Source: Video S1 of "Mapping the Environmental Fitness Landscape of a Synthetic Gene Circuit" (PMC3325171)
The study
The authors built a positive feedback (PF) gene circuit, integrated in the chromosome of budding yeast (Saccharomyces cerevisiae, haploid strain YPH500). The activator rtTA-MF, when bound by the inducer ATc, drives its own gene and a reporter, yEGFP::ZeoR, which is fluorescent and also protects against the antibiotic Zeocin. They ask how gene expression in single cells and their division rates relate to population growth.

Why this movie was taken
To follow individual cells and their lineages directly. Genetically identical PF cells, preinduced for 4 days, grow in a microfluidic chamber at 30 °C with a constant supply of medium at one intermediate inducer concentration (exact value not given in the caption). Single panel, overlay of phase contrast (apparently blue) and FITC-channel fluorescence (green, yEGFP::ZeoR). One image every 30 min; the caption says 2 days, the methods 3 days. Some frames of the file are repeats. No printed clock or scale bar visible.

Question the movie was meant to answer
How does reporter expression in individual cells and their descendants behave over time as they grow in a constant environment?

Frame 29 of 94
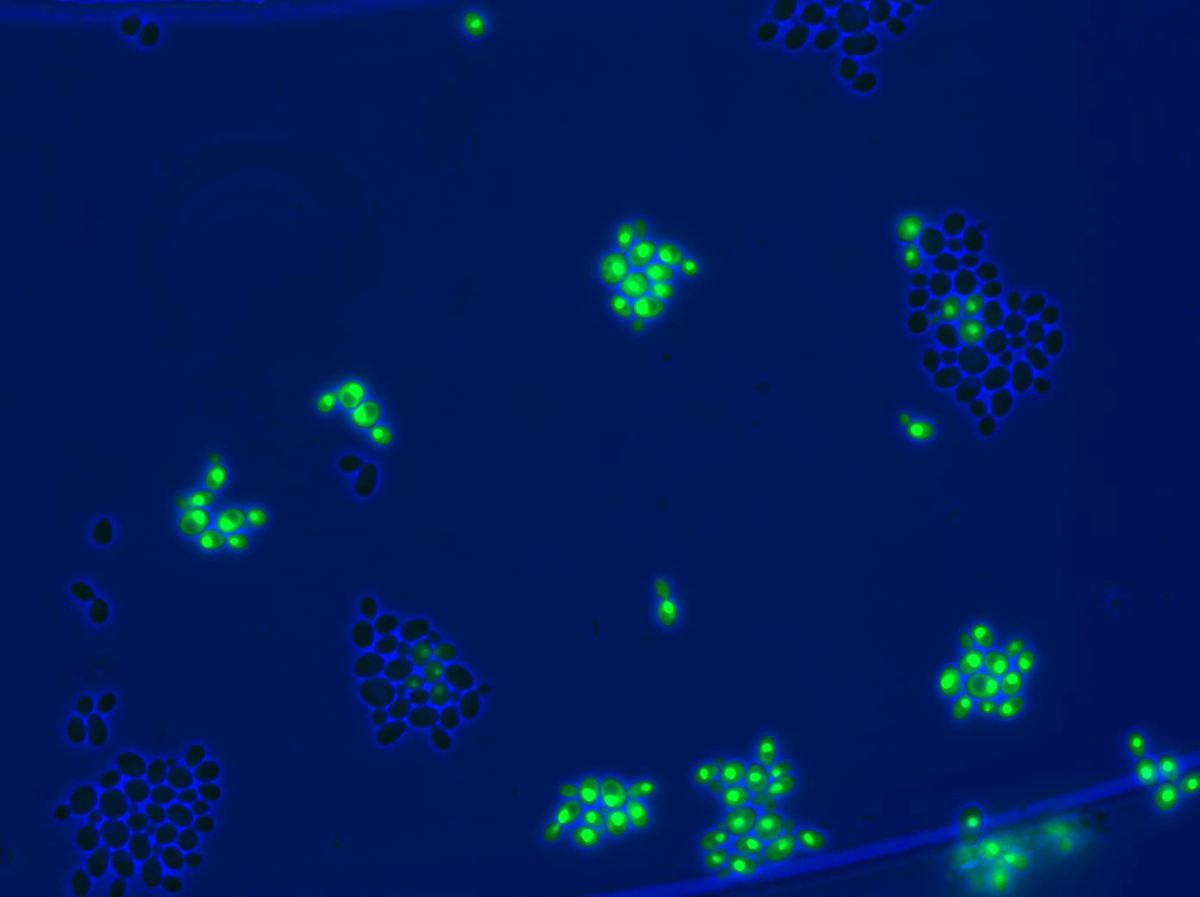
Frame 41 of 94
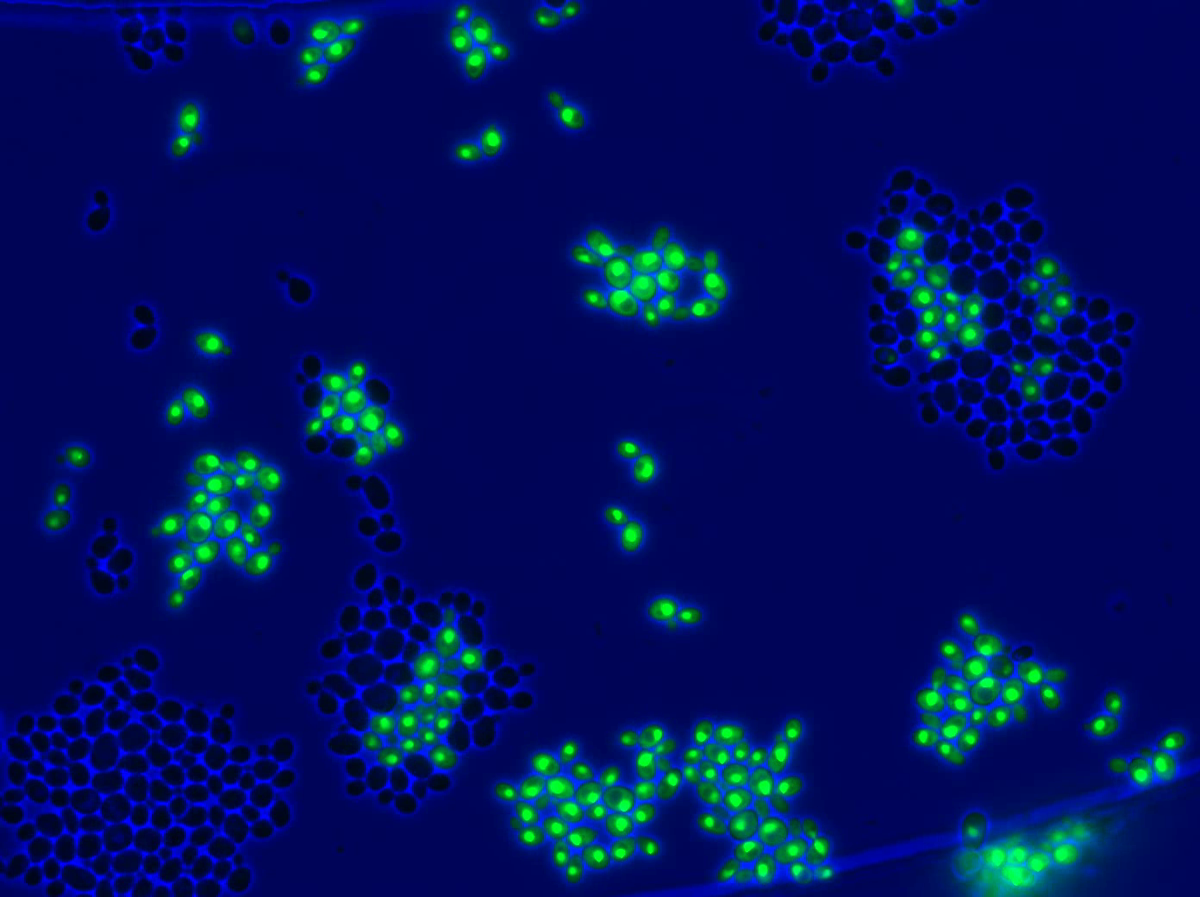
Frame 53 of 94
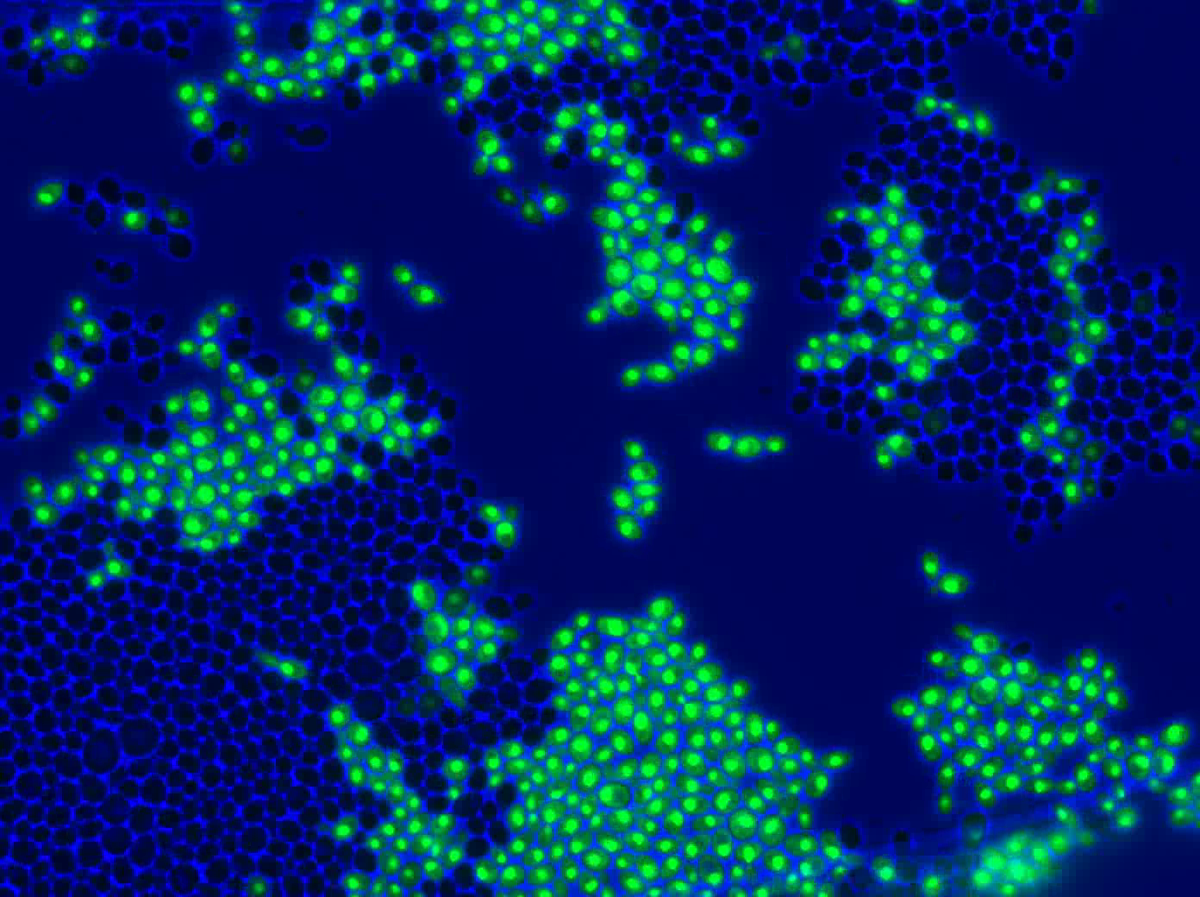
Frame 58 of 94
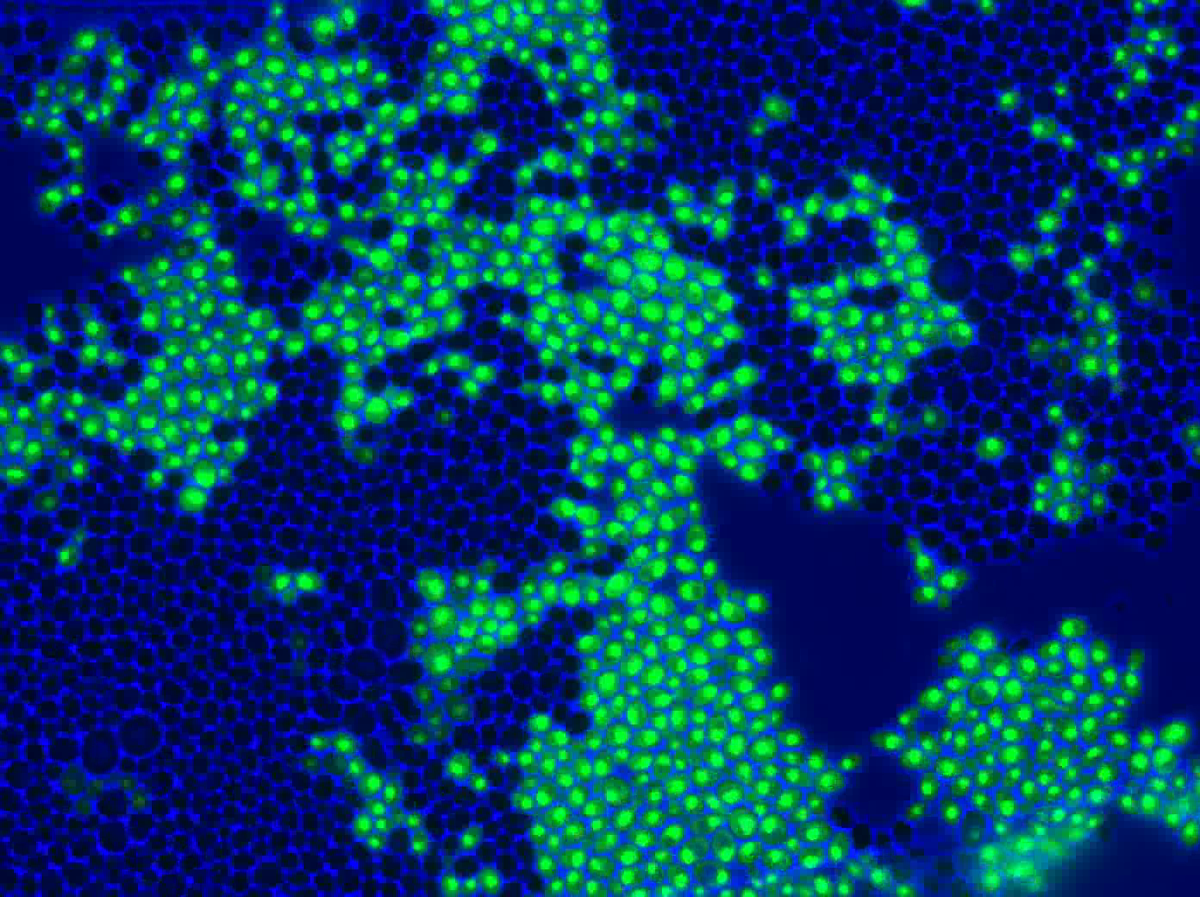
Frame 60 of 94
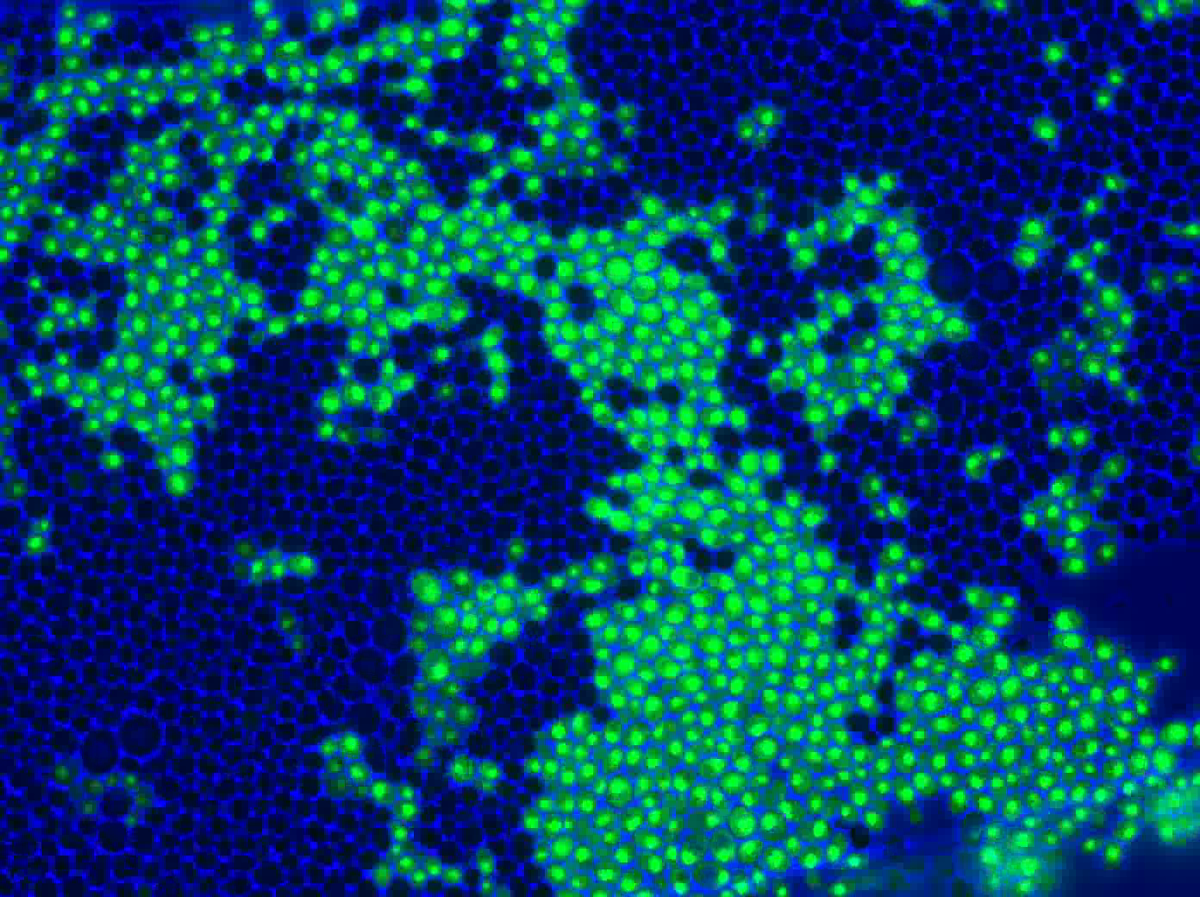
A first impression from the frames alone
OFF cells activate in clustered groups, many cells within a few hours. Seen: groups of adjacent cells, not isolated ones, become dim at about frames 24-29 and brighten by about frames 41-46. The right-hand colony does this more than once in separate patches, while the largest OFF colony stays dark over the same period. Inference: the deciding fluctuation may occur in a shared ancestor one or more divisions before the reporter becomes visible, so kin inherit a near-threshold amount of rtTA. A shared local cue or incoming cells are alternatives.

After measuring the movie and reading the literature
Yeast mother and daughter often switch on together
In five of six mother-daughter pairs that could be followed, both dark yeast cells switched on a self-reinforcing synthetic gene circuit within about an hour of each other, as already described for similar yeast switches.

The key test comes first: activation times could not be compared among sisters, cousins and unrelated neighbours, because images are 30 min apart, colonies rotate and cells are lost to flow. The activator is not imaged. What follows rests on six readable mother-daughter pairs.

The observation stands. In the lower dark colony no cell is on at frame 25; three adjacent cells turn on within about 1.5 frames and five are bright by 30. The right colony has four groups between frames 16 and 36. The largest dark colony has no activation through frame 42, then two dim cells at 43-44. Gain steps at frames 18 and 38 do not explain the onsets.

Are groups families? Three isolated microcolonies, without neighbours, answer best: mother and daughters light within about one frame of each other. With the right colony, 5 of 6 pairs, or 4 of 5 families, switch together within 63 min. Buds appeared roughly 1-3 h before their onset, so these are not simply buds of bright cells. The sixth pair splits: the daughter switches, while the mother rises slightly and relapses. At the paper's rate, four of five families would coincide by chance with probability 5.6e-5, but 0.05 if the true hazard were 0.2/h, and the pairs were chosen after viewing.

Evidence against also exists. Two single cells switch beside bright patches without a shown partner. Most index cells still touch dark cells an hour later. One right-hand pair (p2) proved to be a bud formed at onset and was dropped. Parentage in the lower group is only partly readable. Dark cells near bright ones switch in 6 of 294 steps against 18 of 1751 far away, p=0.14, and equal once three bad links go, so a contact cue is neither supported nor fully excluded.

The reader's idea is therefore partly supported: relatives share something. That it is near-threshold rtTA, or was decided more than one division earlier, is untested.

The source paper uses this movie for switching rates and lineage averages; Fig S12C plots traces without kinship and Fig 6C is a cartoon; Fig 4 concerns sorting. PMC9162332 already shows synchronous mother-daughter activation and predisposed pedigrees, and describes the same in a yeast GAL circuit by Kaufmann et al., which could not be opened. This is a small further example in a simpler circuit.

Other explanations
(1) One switched cell plus division, 0.12 as sole cause. Explains later growth, p2's bud at onset and other buds. Against: 5 of 6 strict pairs.

(2) Shared local cue, 0.05. Against: three isolated families do it; no clear excess near bright cells (p=0.14 raw, 1.0 after removing bad links); p1 mother stays OFF beside its ON daughter. For: two single activations beside bright patches. A family-sized microenvironment cannot be excluded.

(3) Incoming bright cells, <0.02 for the groups: green rises gradually in resident cells. Cells do land elsewhere.

(4) Gain or glare, <0.02: gain steps at 18 and 38 do not match onsets; a cell beside p2 sits at about 10-12 raw while activated cells reach 50-100.

(5) Fluorophore and reporter delay: commitment may be nearer the visible onset than buds suggest; compatible with the main reading, not separable here.

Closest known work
PMC9162332 (opened) is nearest: Candida white-opaque switching, mother-daughter pairs activate Wor1 synchronously, sometimes four relatives; mixed-fate pedigrees imply a predisposing event 1-4 divisions earlier. Same: positive autoregulation, kin synchrony, some relatives failing. Differs: natural regulator, real pedigrees, many more events.

PMC1964776 (Kaufmann 2007), not available; known here only as PMC9162332 describes it: a yeast GAL network with one positive loop, correlated activation in pedigrees, at times separated by non-activating cells.

PMC6418128 (search opening only): correlated transcription in mouse sister cells.

LEFT AS NEW: only the example, six pairs in a minimal rtTA circuit of S. cerevisiae.

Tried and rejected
Corrections after self-check: p2 was first read as a mother with a 3-h-old daughter; a check shows a new bud at frame 22, so it was dropped. An earlier count of nine overlapping pairs was replaced by six strict pairs. 'Daughters lead' was dropped: daughter first in 3 of 5 co-switching pairs (bottom x2, p3), a tie at top, mother first by about one frame in the left microcolony; in the uncounted p2 the mother is first.

Gain artefact rejected. Local-cue hazard test gave no clear excess; linking is noisy and misses some onsets. Fate of p2's earlier bud (value about 6 at frame 21, then gone) and a third small cell in the left microcolony (frame 30, gone at 31) unknown. Parentage of lower cell C, p4 and the two single cells unresolved. Guessed ids not available: checks.

